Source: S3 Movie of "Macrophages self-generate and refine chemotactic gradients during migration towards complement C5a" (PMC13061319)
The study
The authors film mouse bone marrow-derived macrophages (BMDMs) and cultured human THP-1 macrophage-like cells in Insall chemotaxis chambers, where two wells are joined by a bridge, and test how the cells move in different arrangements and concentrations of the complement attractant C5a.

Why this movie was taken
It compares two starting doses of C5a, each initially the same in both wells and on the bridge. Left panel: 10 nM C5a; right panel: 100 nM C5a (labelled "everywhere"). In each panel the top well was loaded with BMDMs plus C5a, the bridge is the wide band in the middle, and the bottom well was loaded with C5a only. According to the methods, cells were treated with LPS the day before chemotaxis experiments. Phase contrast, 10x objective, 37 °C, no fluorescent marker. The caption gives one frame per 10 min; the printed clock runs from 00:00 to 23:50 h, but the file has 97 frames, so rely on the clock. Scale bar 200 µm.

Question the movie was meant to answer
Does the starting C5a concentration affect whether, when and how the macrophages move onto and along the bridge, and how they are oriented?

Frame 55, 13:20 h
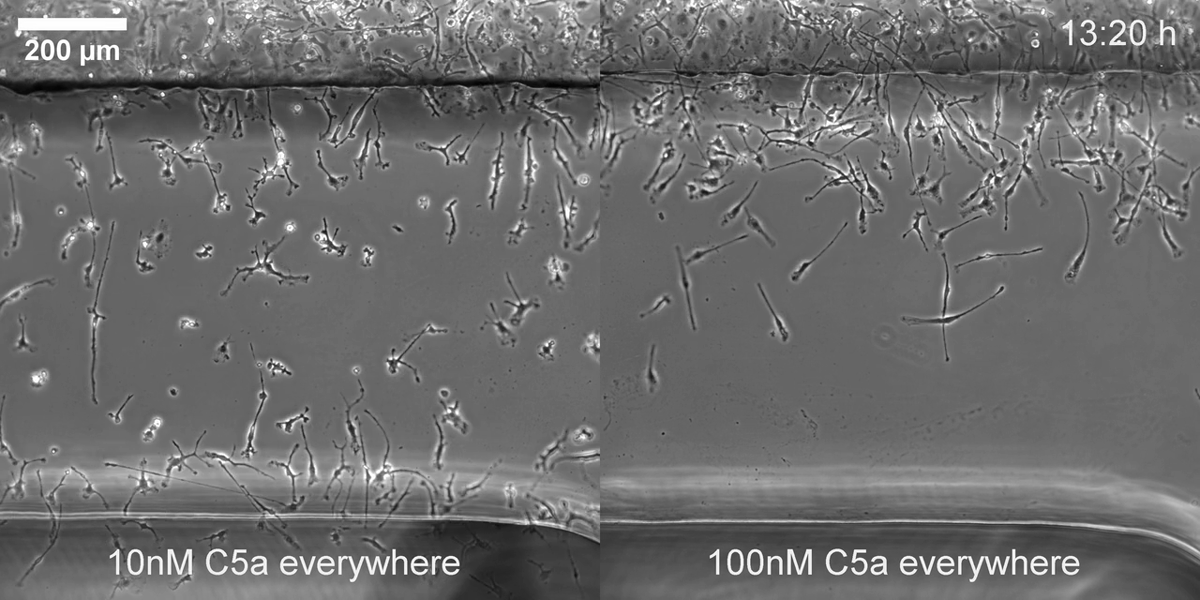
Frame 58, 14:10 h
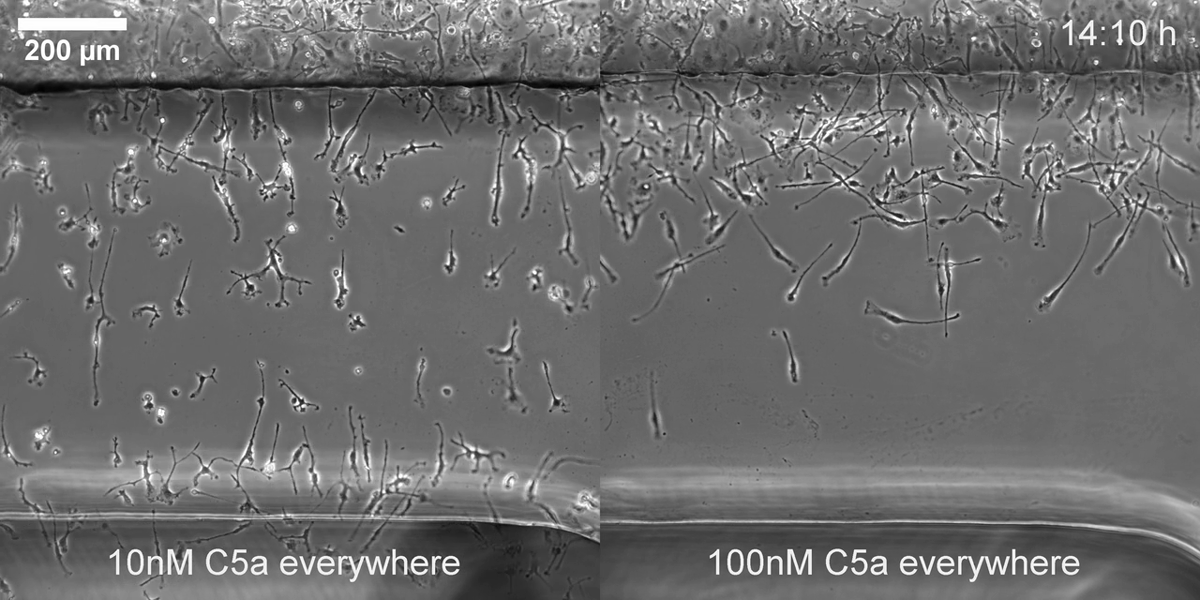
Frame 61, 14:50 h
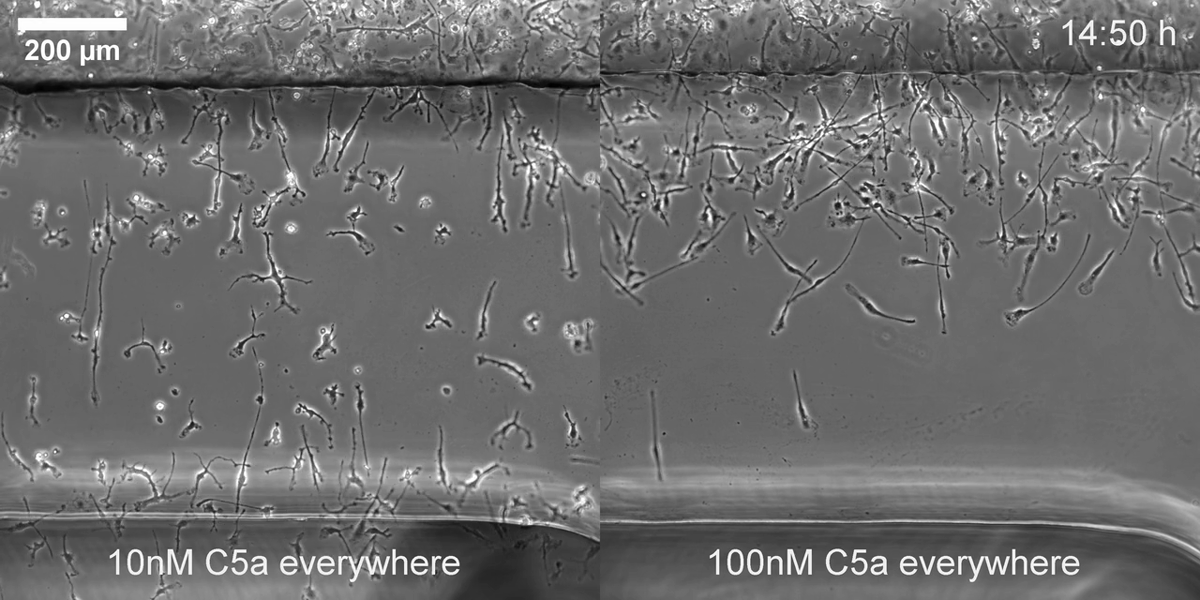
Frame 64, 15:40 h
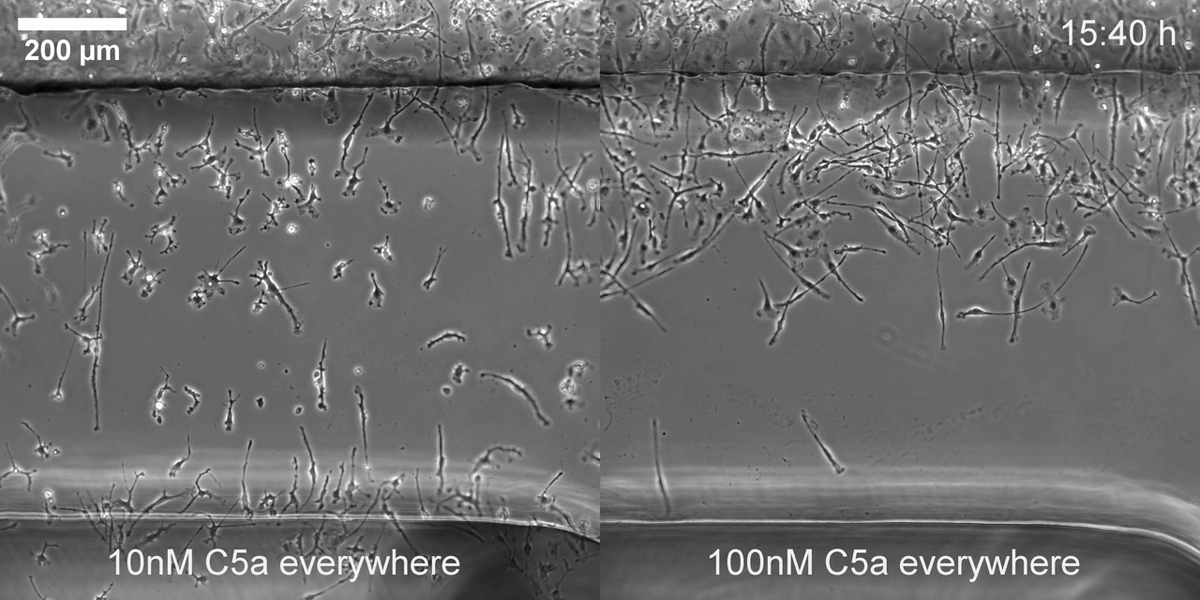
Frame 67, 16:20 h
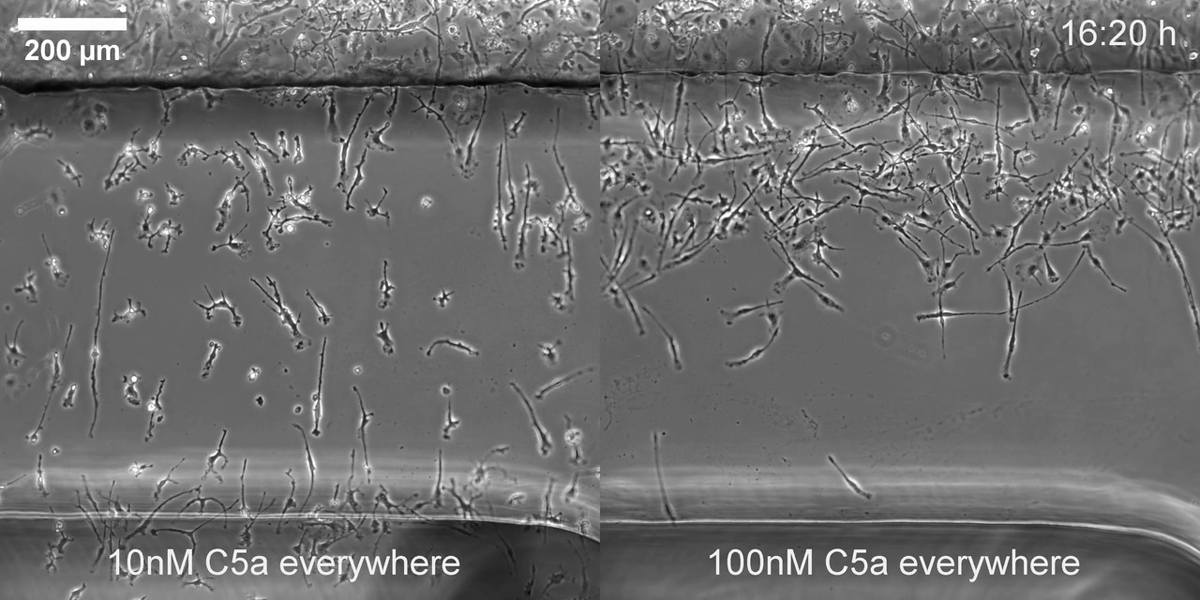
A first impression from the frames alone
The 100 nM population travels as a detached band, and recruitment fades while the well is still full. Seen: macrophages leave 100 nM as a dense band. From about 17:40 the strip beside the well thins, although many cells remain in the well. At 10 nM cells are spread along the bridge and no comparable band forms. Established: cells that destroy their own attractant can form a wave, and cells left behind the wave lose the cue. Inference: departure may have a limited time window set by C5a removal, which would strand the remaining well cells. Local crowd attraction or exhaustion of a motile subset would look similar. The end of recruitment is less explained by the notes than the delayed start.

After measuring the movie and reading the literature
Macrophage band leaves the well; resupply slows
In the one 100 nM field filmed, macrophages leave the loaded well as a dense moving band while new departures slow several-fold, but the strip behind never empties, the cause cannot be seen, and bands that leave other cells behind are already known from self-made gradients.

What is untested comes first: C5a is not visible in this movie and nothing was re-added or blocked, so a departure window closed by C5a removal cannot be shown from it. There is one field at 100 nM.

In that field the band is real. Its rear moves from about 65 to 247 µm from the well between frames 65 and 97, and its front from about 305 µm at frame 61 to 518 µm at frame 97. It is not detached: the strip behind stays about half covered and holds more cell bodies than the same strip at 10 nM. Supply falls, though unevenly. Net gain on the bridge is 75, 32, 40 and 14 bodies per hour in four successive windows, or 0.63 to 0.13 per visible well body; tracked flux beside the well falls from 14.4 to 4.4 cells per hour with separate intervals. Absolute values disagree between methods, so only the direction is used. The visible well margin thins by 15-25%.

Bands with a thinner zone behind appear in 3 of 3 other cell movies opened. A clear and lasting fall in supply appears in only 1 of those 3, S4; at 30 nM it dips and recovers, and in S1 it changes little.

The best explanation for the band is the authors' own: cells remove C5a and the wave carries the gradient. Their model separates at 100 nM and trails at 10 nM. For the fading supply the evidence is split. S4 supports cue loss: supply falls without a speed drop and cells behind lose direction. S1 and 30 nM go the other way, with cells behind the wave still directed. At 100 nM the trailing direction overlaps both the band and the no-C5a control and decides nothing. Late slowing in both panels of this movie is a serious rival, though the 10 nM intervals overlap slightly.

The source reports the delay, the wave and its dose dependence, and models 100 nM, but I found no plot of departures over time. Tweedy 2016 had already shown the general rule in Dictyostelium: a finite dense wave, excess cells left behind, and a decaying responding fraction. What remains is a count from one field. Also unexplained is why Fig 5E has almost no crossings at 100 nM while this movie has many; seeding density or replicate variability may account for it.

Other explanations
1. General late slow-down (ageing, phototoxicity, medium). For: near-edge speed falls 38 to 21 µm/h at 10 nM and 36 to 24 at 100 nM, and flux falls in both. Against: the 10 nM flux intervals overlap; far-region speed at 10 nM barely changes, 57 to 50; S4 supply falls without a speed drop. About 0.25.
2. Emptying of the well margin or a motile subset. For: the visible margin thins by 15-25%. Against: net gain per visible well body still falls about 5-fold. Motile cells in the well were not identified, so a subset is untested. About 0.2.
3. Crowd attraction or secondary attractants. For: the authors leave this open, and apyrase changed speed. Against: the model forms the band without them. About 0.1.
4. Measurement artefact. Body counts, several occupancy thresholds and tracking agree in direction. Below 0.05 for the band; about 0.05 for the fade.

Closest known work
PMC4794234 (Tweedy 2016; passages opened). Same: dense leading wave, denser at high attractant; excess cells left behind without attractant; responding fraction decays near-exponentially; saturation delays the wave without blocking it. Differs: Dictyostelium, folate, under agarose, with undirected rear cells. What is left as new is only a count of departures at 100 nM in one macrophage field.
PMC13061319 (source, opened): same system and mechanism; no time course of departures.
PMC7066204 (abstract only): robustness of self-generated gradients to saturation.
PMC12403085 (abstract only): theory of mixed populations.

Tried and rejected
Area occupancy as recruitment: saturates near 0.9, so bodies and tracks were used. A rear edge at 65% of peak: jumps between frames because the rear never clears. 'No band at 10 nM' as a dose rule: rejected, S1 at 10 nM forms one. My first reading that all trailing cells stay directed: withdrawn after S4, and because the 100 nM interval overlaps the no-C5a control. Ageing as the whole explanation: weakened by S4. S5 counts at 0 and 3 nM include debris or texture and were used only for fronts.

